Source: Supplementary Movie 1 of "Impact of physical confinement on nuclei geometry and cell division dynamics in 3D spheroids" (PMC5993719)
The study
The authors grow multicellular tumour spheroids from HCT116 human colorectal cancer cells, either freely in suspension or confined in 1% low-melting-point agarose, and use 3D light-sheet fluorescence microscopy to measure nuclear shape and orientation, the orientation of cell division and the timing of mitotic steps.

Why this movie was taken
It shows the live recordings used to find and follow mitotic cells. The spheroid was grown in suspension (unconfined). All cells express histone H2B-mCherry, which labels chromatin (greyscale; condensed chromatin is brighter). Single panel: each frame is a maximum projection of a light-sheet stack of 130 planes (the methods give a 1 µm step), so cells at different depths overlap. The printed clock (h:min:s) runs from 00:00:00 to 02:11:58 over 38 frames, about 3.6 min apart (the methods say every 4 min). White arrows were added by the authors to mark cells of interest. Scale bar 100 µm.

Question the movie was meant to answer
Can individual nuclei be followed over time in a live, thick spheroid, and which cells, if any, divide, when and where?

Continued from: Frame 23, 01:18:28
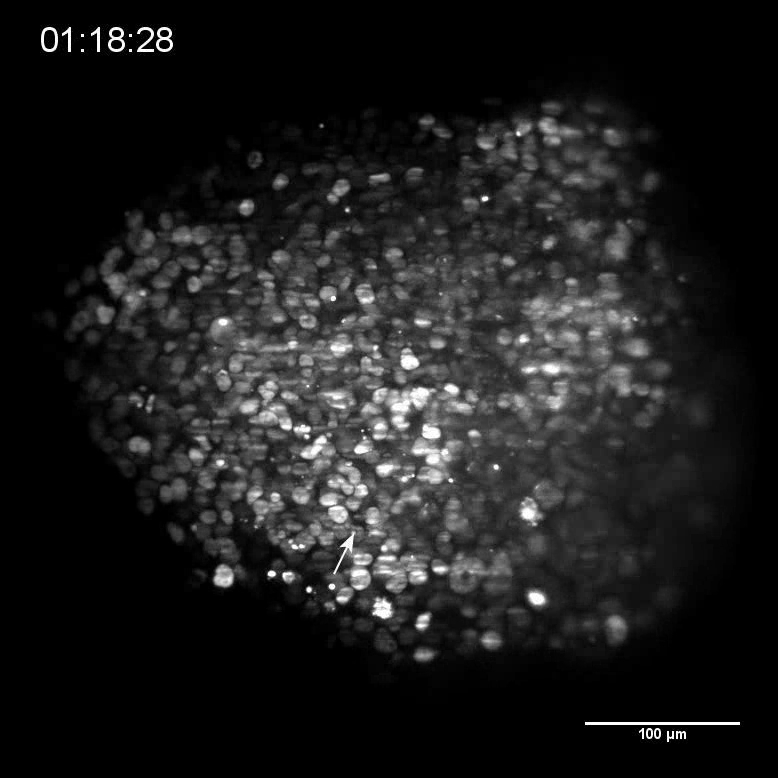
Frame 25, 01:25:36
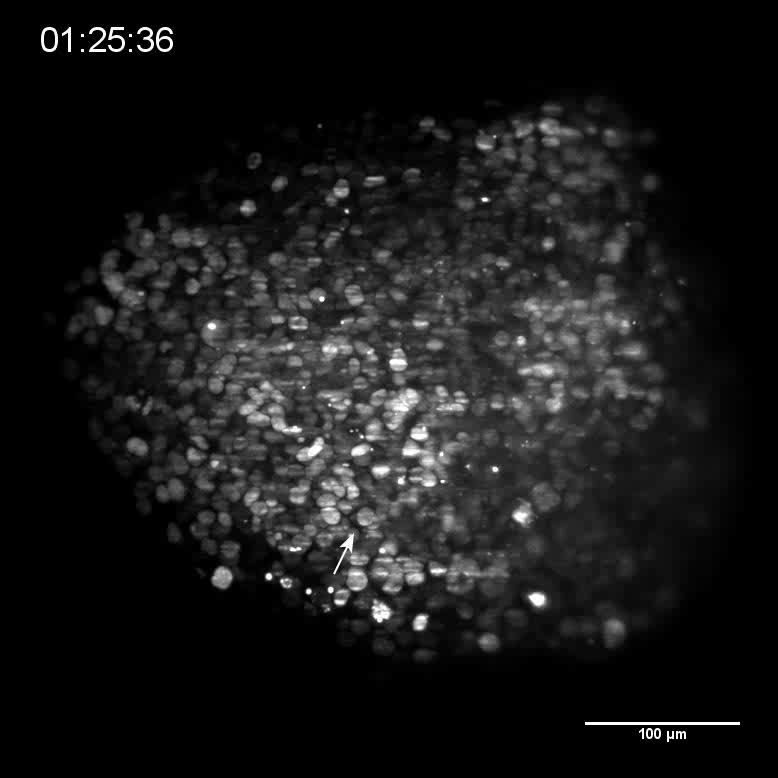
The cell inside the left rim is probably beginning to loosen its separated chromosomes. Its two sets, still about 10 µm apart, have broadened and dimmed relative to a bright interphase neighbour, not only with the general dimming at 01:25:36. Decondensation in telophase would do this; neither set is yet a rounded nucleus.

The lower-margin rosette stays in one piece, unaligned and undivided. It is probably a prolonged prometaphase.

The spheroid keeps turning. Mid-spheroid cells travel mostly about 4–7 µm in the same direction while nuclei near the upper and lower margins move only 1–2 µm, again favouring rotation over migration.

The tapered mid-spheroid nucleus now shows a bright crossbar, but chromatin remains visible on both sides of it. A metaphase plate would gather nearly all of the chromatin, so striping across an intact nucleus is likelier.

On the dim side, the bright oval still does not separate, favouring a condensed dying nucleus over metaphase. The speckled mass shrinks to a compact core, which could be apoptosis. Just beyond the arrow, one nucleus looks rounder and clearer but smooth, with no identifiable mitotic stage.

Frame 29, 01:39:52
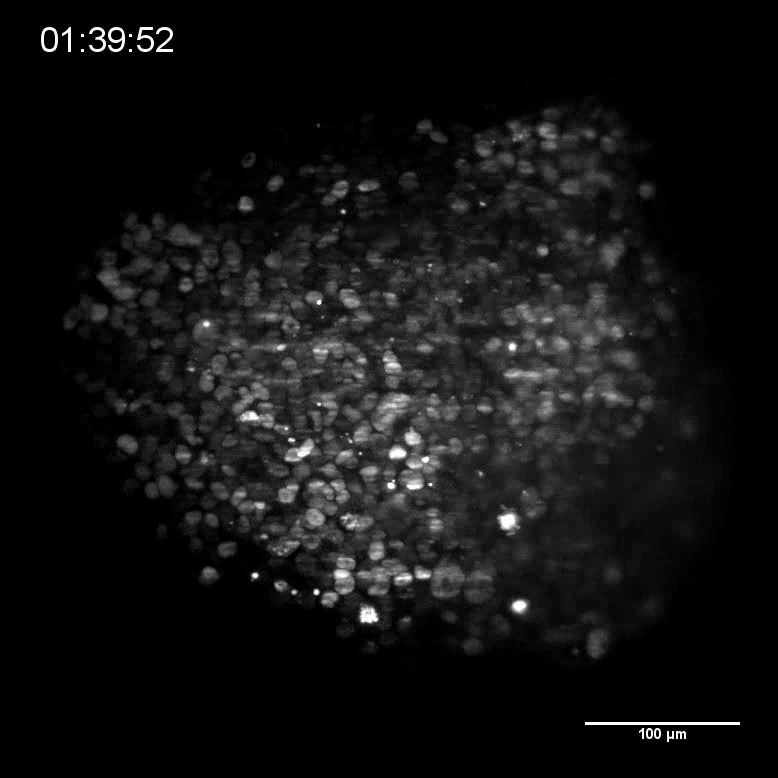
The arrowed lower cell is entering mitosis. Its round, smooth nucleus turns mottled by 01:29:10 and grainy by 01:32:44, and the grains then spread over a broader, less regular patch that persists at 01:39:52. Condensin-driven compaction in prophase would produce the grains, and the lost outline probably means nuclear-envelope breakdown, although H2B does not show the envelope. Neighbouring nuclei stay smooth, so changing light cannot explain this.

Inside the left rim, the divided cell's two chromatin sets become small, smooth, rounded nuclei side by side by 01:36:18–01:39:52, about 35–40 min after anaphase onset. Their chromatin has decondensed, since they are now dimmer than the interphase neighbour they outshone early in separation. This is one mitosis followed from condensation to daughter nuclei.

The lower-margin rosette tightens to about 12 by 11 µm, some 39 min after it turned grainy, without two chromatid sets. Late congression could compact it, but collapse of a dying cell is also possible. The dim-side mass remains a compact core with small fragments, consistent with apoptosis.

Lower nuclei travel about 7–9 µm sideways against about 3 µm near the upper margin, so the spheroid still rotates. A bright oval nucleus at the lower margin dims abruptly by 01:32:44, probably carried out of the imaged volume.

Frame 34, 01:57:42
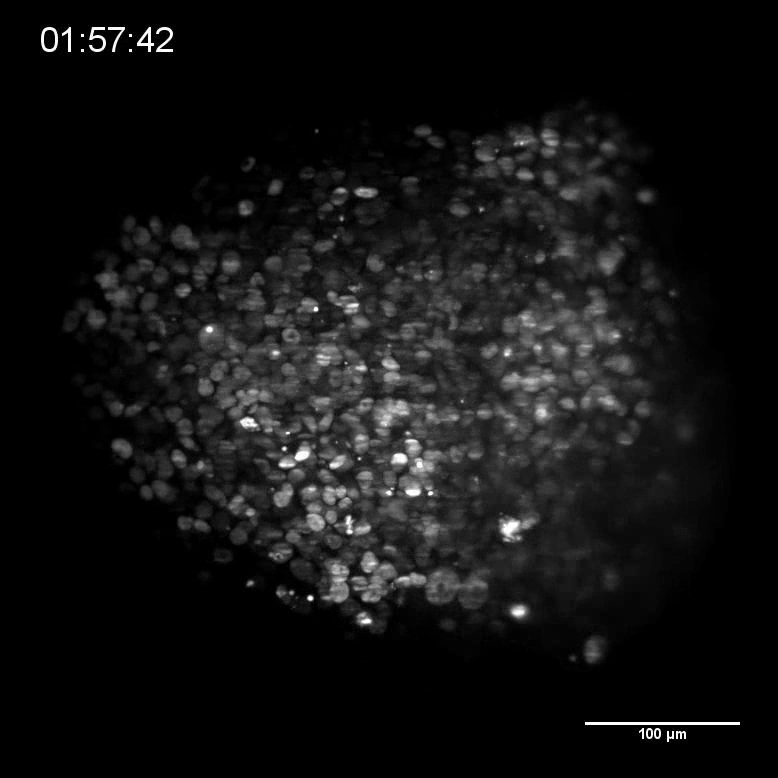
The cell that was entering mitosis in the lower spheroid has reached probable metaphase. Its grainy chromatin gathers into a narrow, upright bright bar by about 01:47:00, which sharpens and persists, about 13 µm long, at 01:57:42. As kinetochores attach to spindle microtubules, chromosomes congress to the cell's equator, and this bar would be that plate seen edge-on. It lies across the striping, so stripes cannot easily fake it, and the order from smooth to grainy to bar favours mitosis over apoptotic fragmentation. Congression took roughly 15 min from the first clear grains. I see no separated chromatid sets yet; a fainter patch beside the bar is probably an overlapping nucleus.

The two daughter nuclei inside the left rim stay smooth ovals about 9 µm across, still next to each other, as expected in early interphase.

The lower-margin rosette flattens into bars about 6 µm apart by 01:47:00, which then shrink and dim. They lie along the striping and never part farther, so anaphase is unproven, and the cell may simply be leaving the volume. The dim-side mass spreads into a more irregular cluster, consistent with apoptotic breakup. Landmark nuclei shift only about 3–5 µm, and the sideways drift reverses after 01:50:34.

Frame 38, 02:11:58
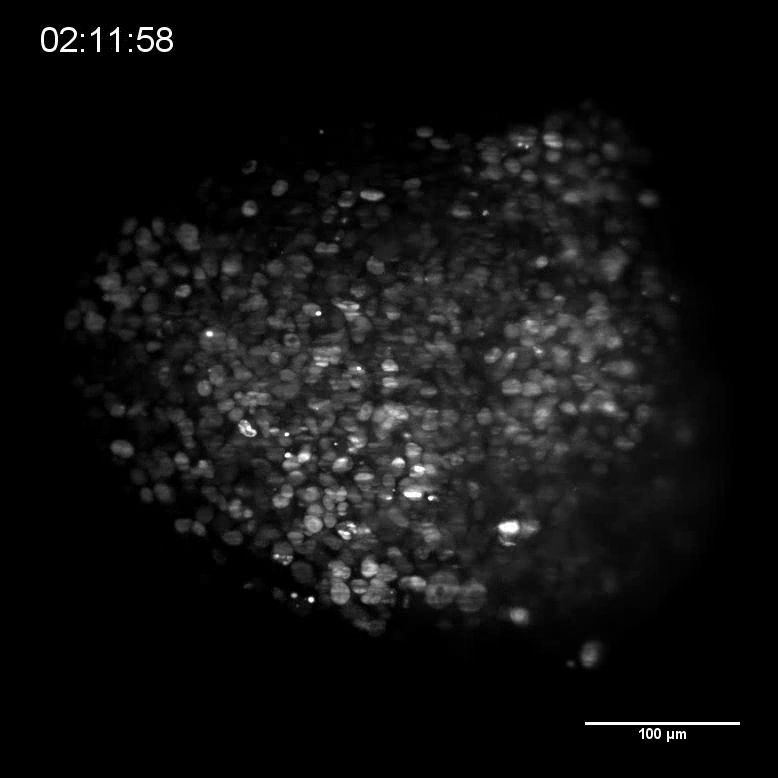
The cell in the lower spheroid probably enters anaphase at the very end. Its plate tilts at 02:01:16–02:04:50, opens into a grainy ring about 12 µm across at 02:08:24, and at 02:11:58 shows two bright sets about 7 µm apart, parallel to the tilted plate. The two earlier cells whose plates opened as rings then separated, so a parting plate fits better than one only turning face-on; only one frame shows the sets. It needed about 40 min from first grains to this point, close to the cell inside the left rim.

That cell's daughters remain two smooth ovals side by side, with no sign of recondensing.

Nearer the left rim, another cell's bright, irregular chromatin becomes a ring about 10 µm across, perhaps prometaphase or metaphase seen end-on, although dying chromatin can form rings too. The dim-side mass compacts into unequal blocks, which favours apoptosis, and the lower-margin mitotic-looking cell fades from view undivided as far as can be seen.

Most neighbours stay trackable. Across the recording, three cells clearly separate their chromatids, a fourth probably does, and one is followed from condensation to re-formed daughter nuclei.

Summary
HCT116 cells in a spheroid stay joined while each runs its own cell cycle. H2B-mCherry reports their chromatin: smooth nuclei in interphase, a compact plate at metaphase and two separating sets in anaphase. Most cells stayed in interphase. Three cells clearly separated their chromatids. A rim cell held a plate until 00:03:34 and had two sets about 11 µm apart by 00:10:42. A lower-margin cell held a plate to 00:14:16, opened at 00:17:50 and reached 12 µm by 00:21:24. A cell inside the left rim turned clumpy at 00:10:42–00:17:50, formed a ring by 00:28:32 and an upright plate by 00:49:56–00:53:30, split at 00:57:04–01:00:38, and had two smooth daughter nuclei by about 01:40. A fourth cell turned grainy at 01:29:10–01:32:44, formed a plate by 01:47:00 and probably began anaphase at 02:08:24–02:11:58. A fifth, at the lower margin, probably stayed in prometaphase from about 01:00:38 and left view undivided. A dim-side mass probably died. The whole spheroid drifted and rotated unevenly, carrying some cells out of the imaged volume.

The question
Yes, for cells on the bright, near side. Nuclei can be followed because neighbours keep their order even during rotation, and one mitosis is followed from condensation to daughter nuclei. Crowding, striping and the dim far side prevent this for the whole spheroid, and H2B cannot show cytokinesis. Divisions lie at or near the outline in projection, in line with mitosis being limited to the outer 70 µm in other unconfined spheroids (PMC3848935), but a maximum projection hides depth and outer cells are easiest to see, so this sample cannot prove that confinement.

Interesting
First, two cells took about 40 min from first graininess to anaphase, and the authors' close-up movie of an unconfined spheroid shows similar times. Chromosomes pass through a ring and then a plate, fitting the known rosette-to-plate sequence (PMC5832872). The lower-margin cell, by contrast, stayed a rosette for about 40 min without a convincing split. An unsatisfied spindle checkpoint, light damage or death in mitosis could explain it. I am fairly sure it is mitotic, since its rosette matches prometaphase in that close-up movie and the authors arrow it. Labelled kinetochores, 1-min sampling and a lower light dose would help.

Second, a few lower-central nuclei look about 20 µm wide, roughly twice their neighbours, with dark centres (01:18:28, 02:11:58). They could be polyploid or swollen, with large nucleoli excluding chromatin. Confidence is low, since blur and overlap enlarge nuclei. Single optical sections, DNA-content measurement and nucleolar staining would test this.

Third, compact bright spheres persist at the lower margin, and similar ones remain at 02:11:58. If they are apoptotic bodies, neighbouring cells clear them slowly. Confidence is moderate that they are dead chromatin, but low about clearance, because I cannot match every sphere. A caspase reporter with a membrane marker would show death and engulfment.

